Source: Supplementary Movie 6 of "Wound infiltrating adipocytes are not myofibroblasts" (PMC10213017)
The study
The authors cut 2 mm full-depth punches of back skin from newborn mice, culture them for up to 5 days as a model of wounding and scarring, and use genetic lineage labels, live imaging and sequencing to ask how fat cells and fibroblasts respond to injury.

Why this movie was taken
It is the day 5 film, the last of a series with one film for each day of culture from day 0. The explant is from an AdipoqCre;R26mTmG mouse: cells of the adiponectin (mature adipocyte) lineage carry membrane GFP (green); cells that have not recombined the reporter, including fibroblasts, carry membrane tdTomato (red). Single panel, live 3D multiphoton imaging of a whole explant at 37 °C. There are 56 frames; the printed clock runs from 0:00:00 to 17:02:06 (read as h:min:s, about 18-19 min per frame if evenly spaced) and counts from the start of this film, not of culture. Scale bar 100 µm.

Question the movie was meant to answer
At this stage of culture, what shapes do the green adipocyte-lineage cells have, where are they in the explant, and do their shapes or positions change over time?

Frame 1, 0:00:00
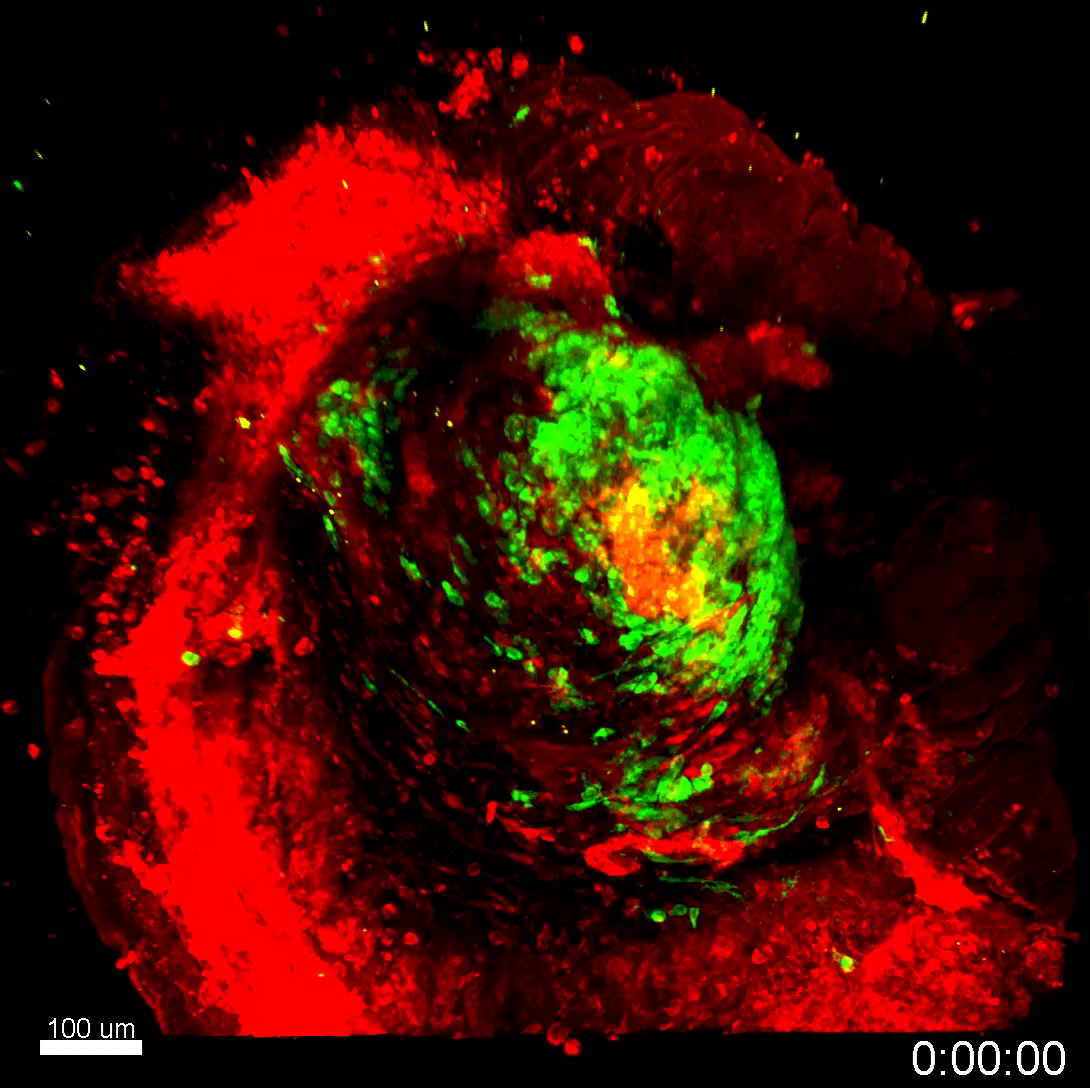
The explant is newborn back skin: epidermis over dermis, a layer of dermal fat beneath, then muscle and loose fascia. Dermal adipocytes are only starting to fill with lipid around birth, first as small multilocular droplets [PMC3608551], while fibroblasts build and pull on matrix. Punching injures the whole piece, and in related explants fascial fibroblasts migrate collectively and contract it into scar-like tissue [PMC7648088]. In this mouse, Cre driven by adiponectin switches a cell permanently from membrane tdTomato to membrane GFP, so GFP reports lineage, not whether a cell is still an adipocyte. The film asks whether these cells hold or change shape and position late in culture.

At day 5 adipocyte-lineage cells are concentrated in a dense crescent on one side of a central mound, with a smaller cluster opposite and scattered cells between. Many are rounded, some with GFP outlining a dark interior, and most look about 10–20 µm across. That is no smaller than the rounded cells of a day 0 explant of this genotype (about 13–20 µm), so size alone does not show lipid loss. Others, toward the mound's lower margin, are spindle-shaped and lie along the same curved tracks as tdTomato cells, suggesting a shared, probably tension-aligned matrix. The thick tdTomato rim is probably curled outer skin. Where both markers coincide, cells probably overlap in depth. One frame cannot show whether spindle cells arose by elongation or migrated there.

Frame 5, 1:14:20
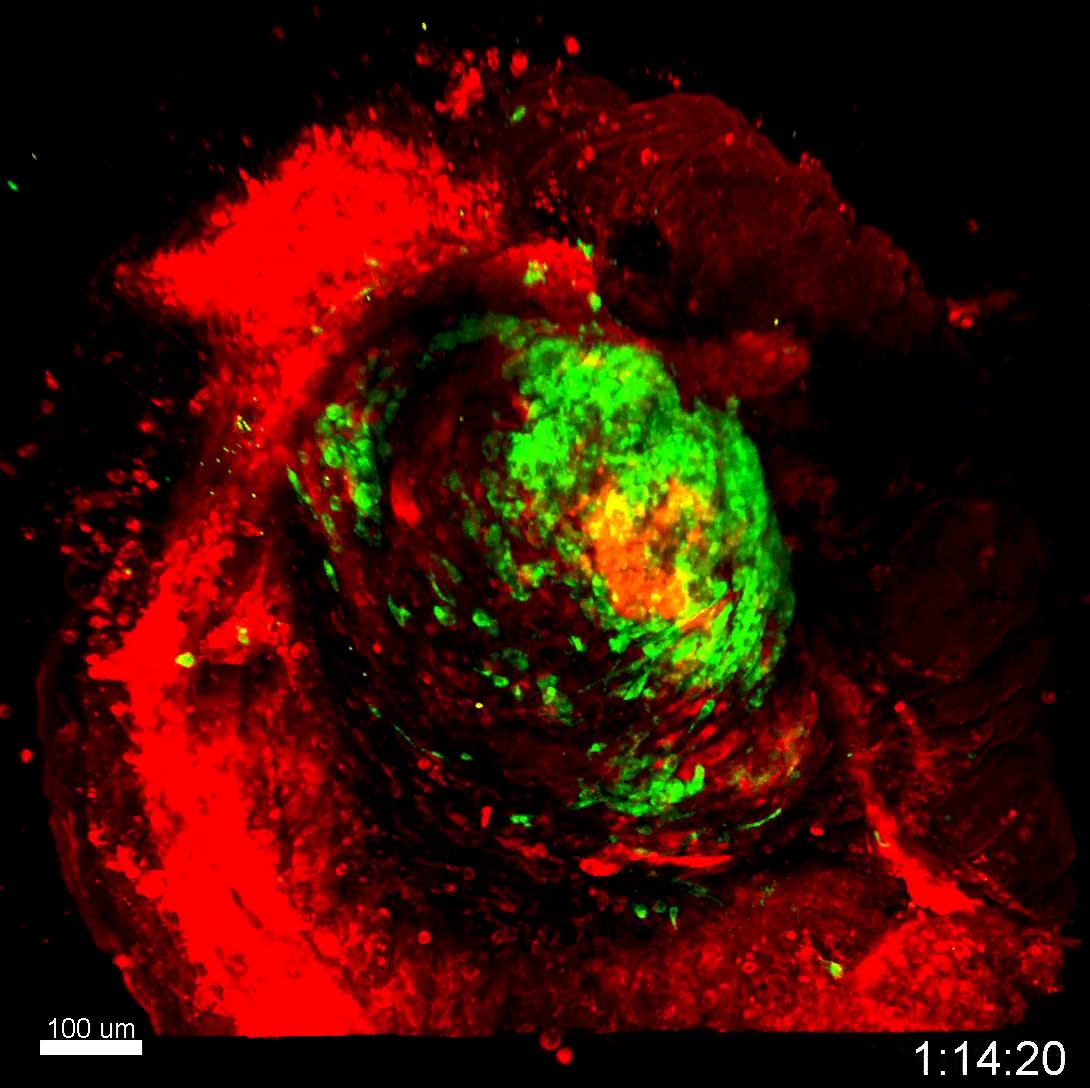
The mound is moving as a connected tissue, carrying adipocyte-lineage cells along with tdTomato cells. Over about 75 minutes, the upper part of the dense crescent shifts about 25 µm toward the opposite cluster, while that cluster slides about 30 µm along the flank toward the lower margin with the scattered cells below it. This far exceeds the drift of the outer rim (mostly about 5 µm or less), and the cluster keeps its general arrangement. A tdTomato patch beside the cluster travels the same way, about 35 µm, and the movement is speeding up.

Such coordinated, curved movement suggests passive transport by a shared matrix, perhaps pulled by contractile fibroblasts, rather than independent migration. Twisting or sinking of the mound in the 3D view, or settling of the explant early in the recording, could contribute.

Most adipocyte-lineage cells keep their rounded or spindle shapes. At the lower end of the crescent, several spindle cells and their thin processes become more distinct; these may be stretching or extending protrusions, but a change in depth or tilt could look the same, so conversion of round cells to spindles is not shown.

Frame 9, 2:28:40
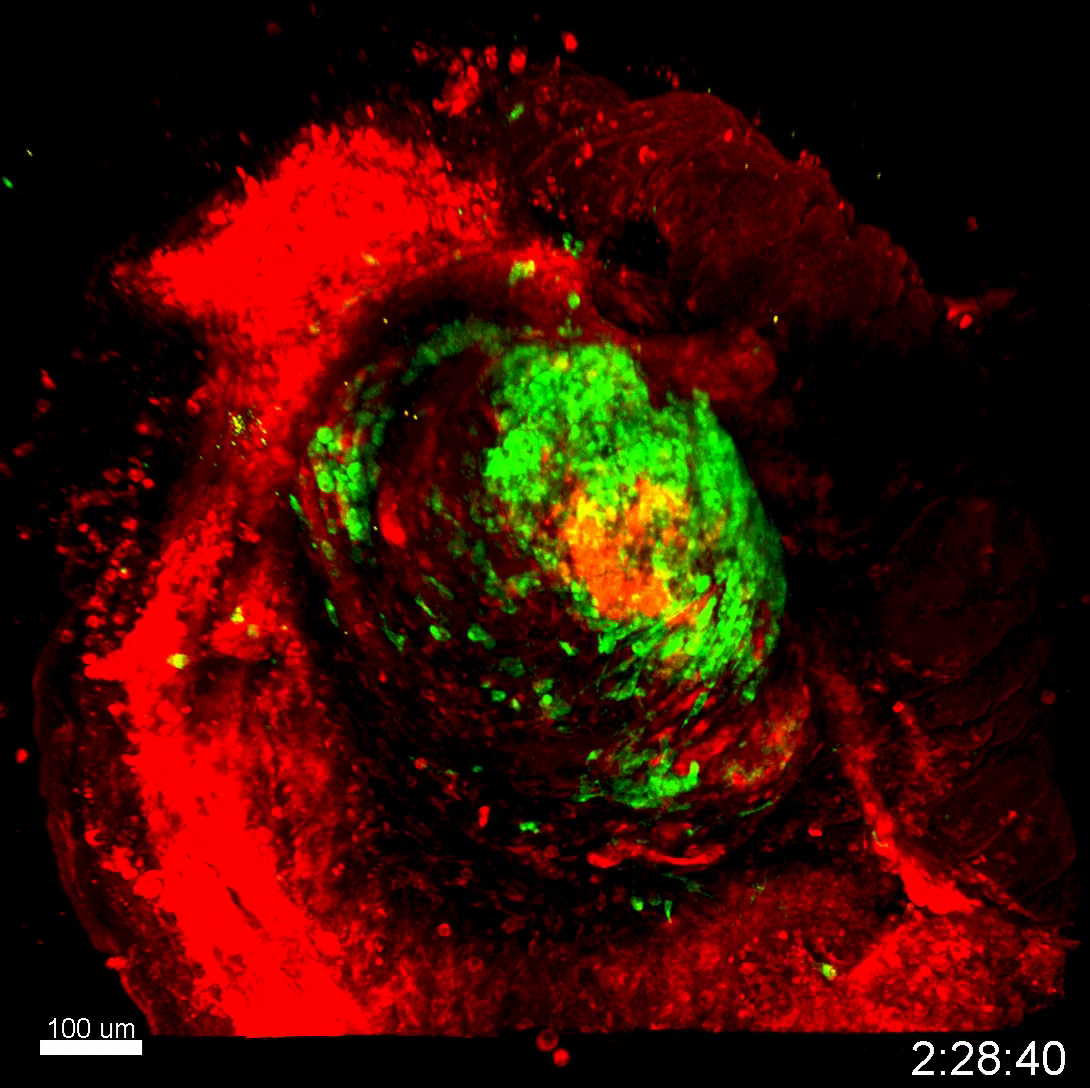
The mound keeps turning and deforming as one sheet, again carrying adipocyte-lineage cells with their tdTomato neighbours. The upper crescent travels about 30 µm toward the opposite cluster and the mixed-marker patch beneath it about 18 µm, while that cluster and the tdTomato patch beside it slide about 24 µm down the flank. Movement peaks early in this interval, at roughly 30 µm per hour, and is already easing by its end. The lower cluster shifts only about 7 µm and the outer rim hardly at all, so the mound is not rotating rigidly: its upper side shears and closes in on a more slowly moving lower margin. The gap between crescent and cluster narrows by about 15 µm, and the mound's projected area shrinks by about 8%.

A tdTomato lobe bordering the upper crescent moves with it, so neighbouring tissue is being carried too. Fibroblast tension through shared matrix would explain this, though tilting or settling of the explant could also contribute.

Rounded cells stay rounded, and spindle cells at the crescent's lower end keep their alignment and thin processes. Position is therefore changing far more than shape, and within the mound I see no round cell becoming a spindle.

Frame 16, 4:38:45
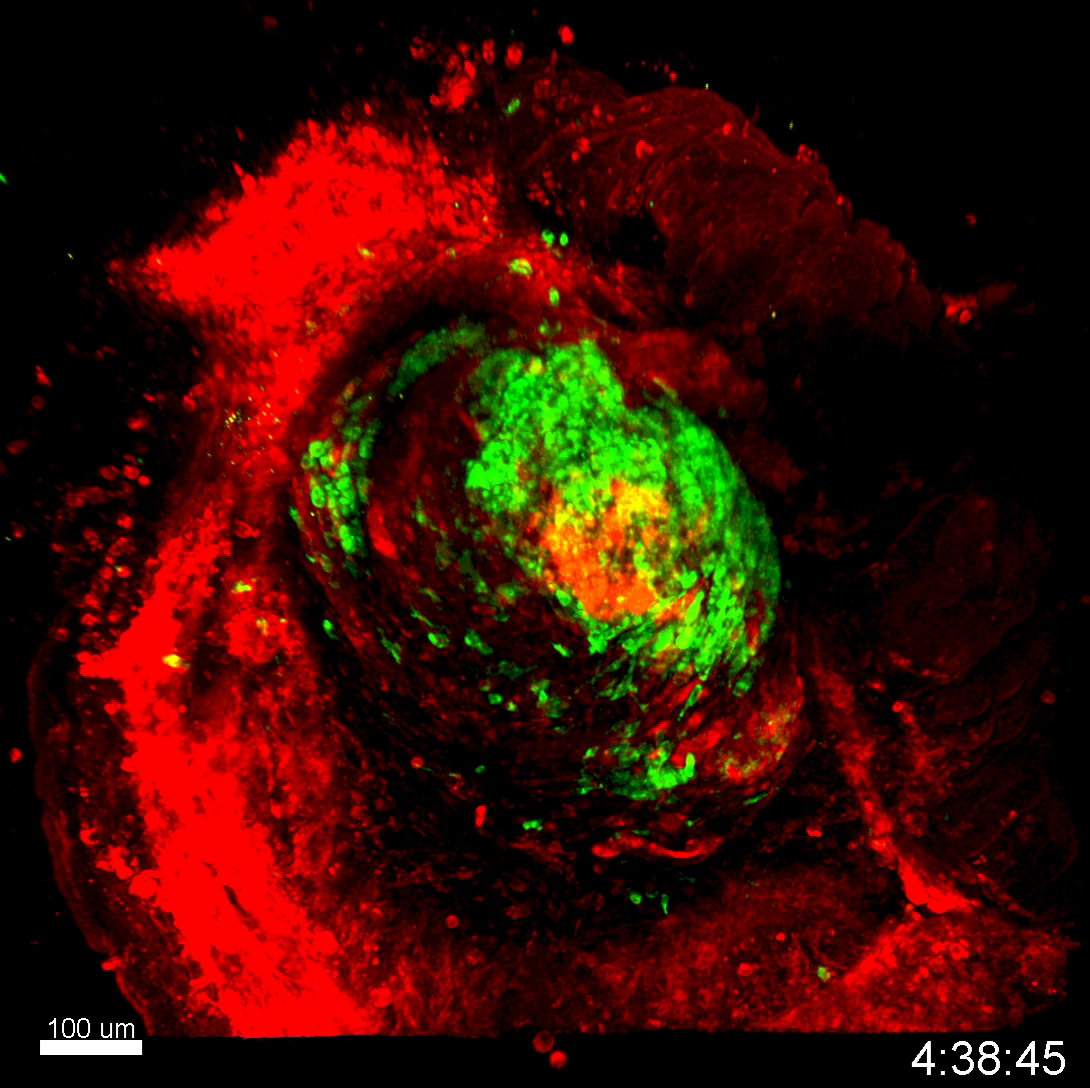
The mound is still being carried as one piece, but more slowly. The upper crescent moves about 20–25 µm and the mixed-marker patch about 14 µm toward the opposite cluster in 130 minutes, less than half their speed in the previous interval. That cluster and its neighbouring tdTomato patch slip about 11–15 µm down the flank, and the lower cluster moves about 8 µm up toward the crescent, while the outer rim stays almost still. The mound's projected area shrinks by a further 6%.

Such slowing would fit a contracting tissue in which fibroblast pull is increasingly balanced by compacted matrix, or an explant settling into place; tension is not measured here. The nearest isolated adipocyte-lineage cell in the tdTomato tissue just above the mound shifts about as far as the crescent, so the moving region extends past the mound's edge.

One small GFP-positive cell does not follow this pattern. In the inner rim beside the opposite flank it leaves a tdTomato lobe and travels about 30 µm toward the rim's upper end, lengthening and then compacting, while a second GFP-positive cell stays in the lobe and the nearby outer rim hardly moves. This is good evidence for independent migration, although its identity as an adipocyte-derived cell rests on GFP alone. Elsewhere round cells remain clustered and spindle cells keep their alignment, as passive carriage predicts.

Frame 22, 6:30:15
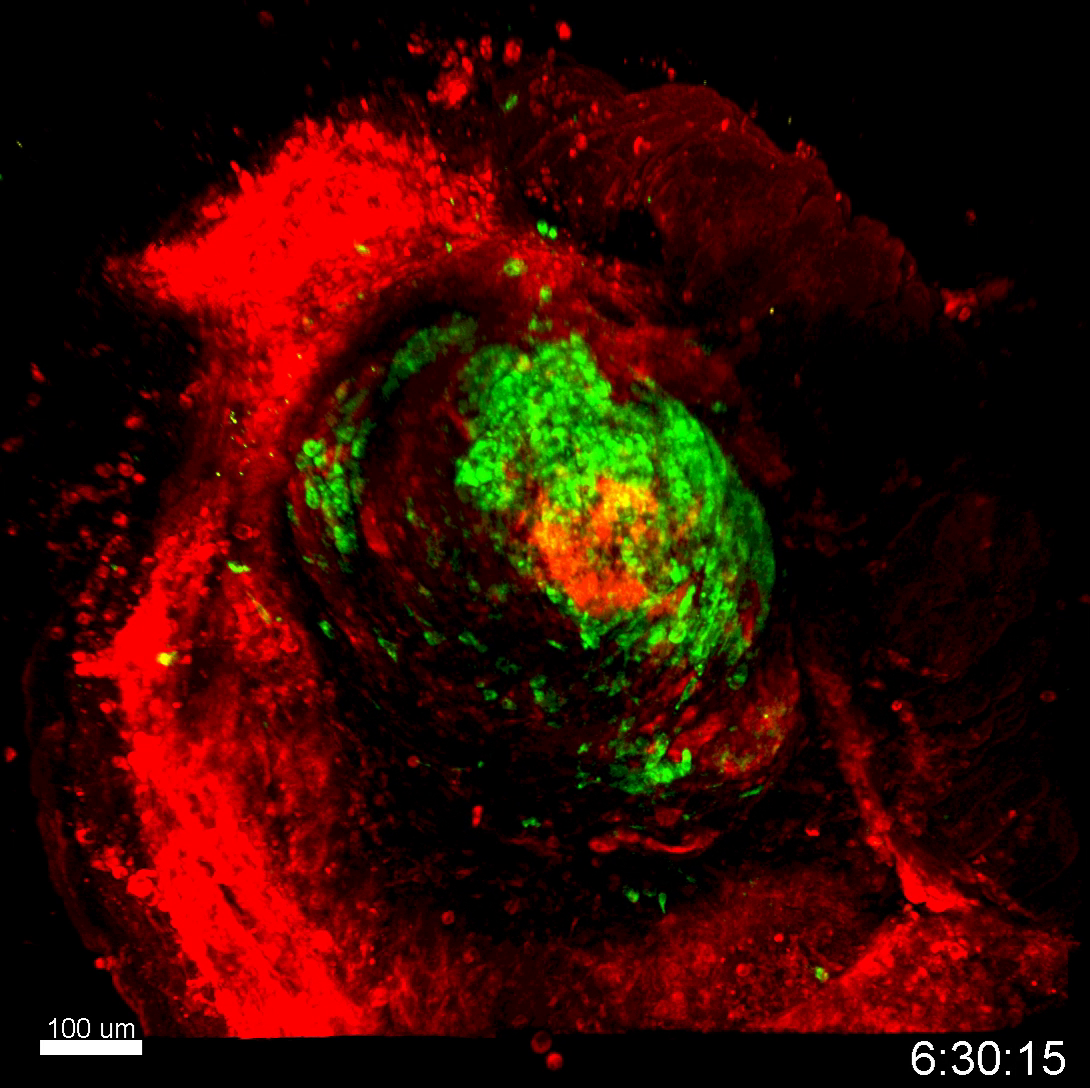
The mound is settling. The upper crescent and mixed-marker patch still travel together toward the opposite cluster, but only about 12–13 µm in 112 minutes, and their path begins to bend toward the upper rim. The opposite cluster stops sliding down the flank, the lower cluster creeps about 6 µm, and the outer rim hardly moves, so the gap closes by only about 6 µm and the mound almost stops shrinking in projection. This would fit a tissue nearing mechanical balance as compacted matrix resists fibroblast pull; fading contractility or the end of explant settling would look the same.

In the inner rim, the small GFP-positive cell that left the tdTomato lobe advances another 20 µm or so toward the rim's upper end, ending stretched crosswise. The second GFP-positive cell, left in the flattening lobe, changes from a compact body about 16 µm long to a thin spindle of nearly 30 µm. Active migration and elongation are likely, but some adjoining tdTomato tissue also shifts upward, so local folding may add to both.

Within the mound, rounded cells keep GFP-outlined dark interiors and spindle cells keep their alignment. Both markers dim together over about 40 minutes around 5:00, which points to depth or imaging rather than cell loss.

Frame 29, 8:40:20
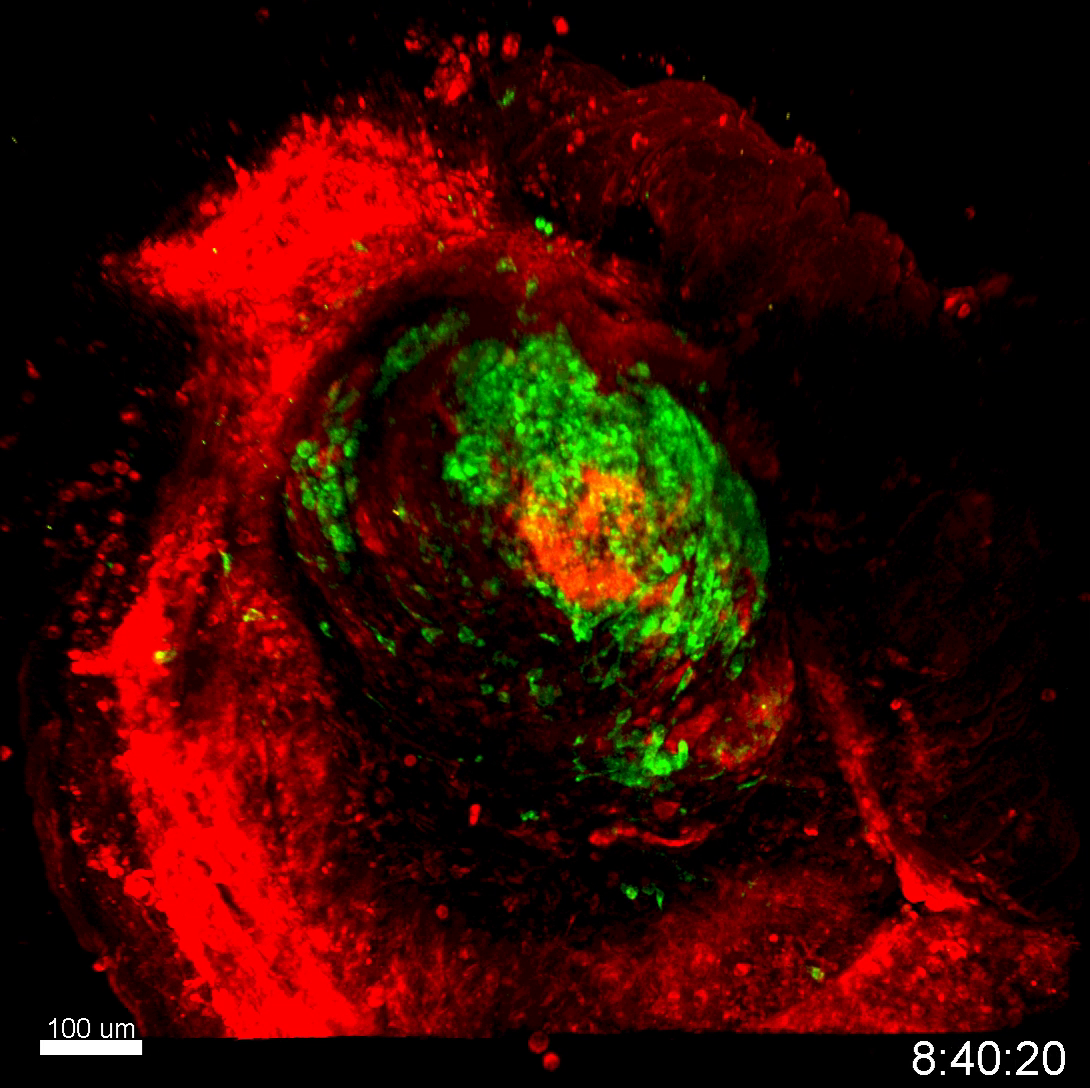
The mound keeps creeping rather than stopping: over 130 minutes the upper crescent and mixed-marker patch move together by about 15 µm, no slower than before, and almost none of it is drift of the outer rim. The opposite cluster moves only about 3 µm, so the gap narrows by about 7 µm. Slow, persistent creep fits weak continuing fibroblast pull against a yielding matrix, though gradual tilting could contribute.

Isolated adipocyte-lineage cells just above the mound show how this movement fades: the nearest moves almost as far as the crescent, the next somewhat less, and the pair farther out only about 5 µm while its two rounded cells draw closer together. Such graded displacement supports transport through connected tissue.

In the inner rim, the migrating GFP-positive cell advances only about 13 µm more and swings from lying crosswise to lengthwise, and its spindle-shaped neighbour becomes compact again, so both cells probably change shape reversibly, though local folding could still contribute. Below the mixed-marker patch, a faint branching GFP-positive network is now recognisable. Within the mound, rounded cells keep their outlines and spindle cells their alignment; I see no clear conversion between them there.

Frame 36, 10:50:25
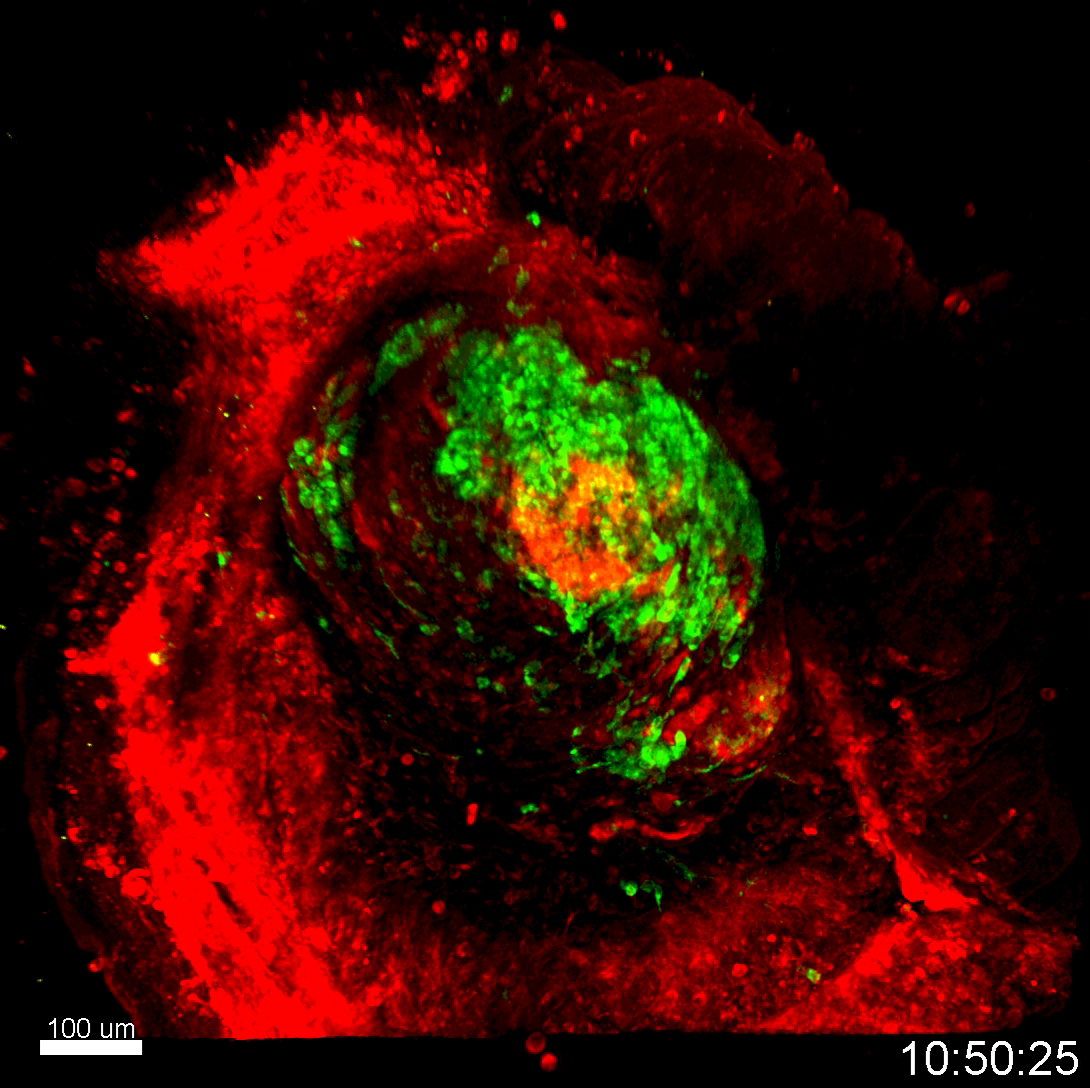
The mound continues its slow creep without visibly speeding up or stopping. Over 130 minutes, the crescent and mixed-marker patch shift together by about 13 µm, now heading as much toward the upper rim as toward the opposite cluster. The lower cluster follows by about 8 µm, while the opposite cluster and outer rim hardly move. The gap closes by about 6 µm, but the mound no longer shrinks in projection, so this looks more like slow bulk displacement than continued compaction; weak fibroblast pull or tilting would fit.

The two rounded adipocyte-lineage cells farther above the mound, which had been drawing together, now overlap and look like one compact cell.

Some adipocyte-lineage cells now change shape. On the flank below the opposite cluster, a slender GFP-positive process lying along a curved track lengthens from about 40 to 60 µm by 10:13. At the upper edge of the lower cluster, a cell with a rounded body and short tail draws out to about 40 µm, toward the crescent. Below the mixed-marker patch a thin, straight stalk joins the branching network, and the inner-rim cell becomes compact and nearly stops. These changes are gradual and local, so active extension along matrix is likely, though movement up from deeper tissue could reveal processes in the same way. Most rounded cells in the clusters stay rounded.

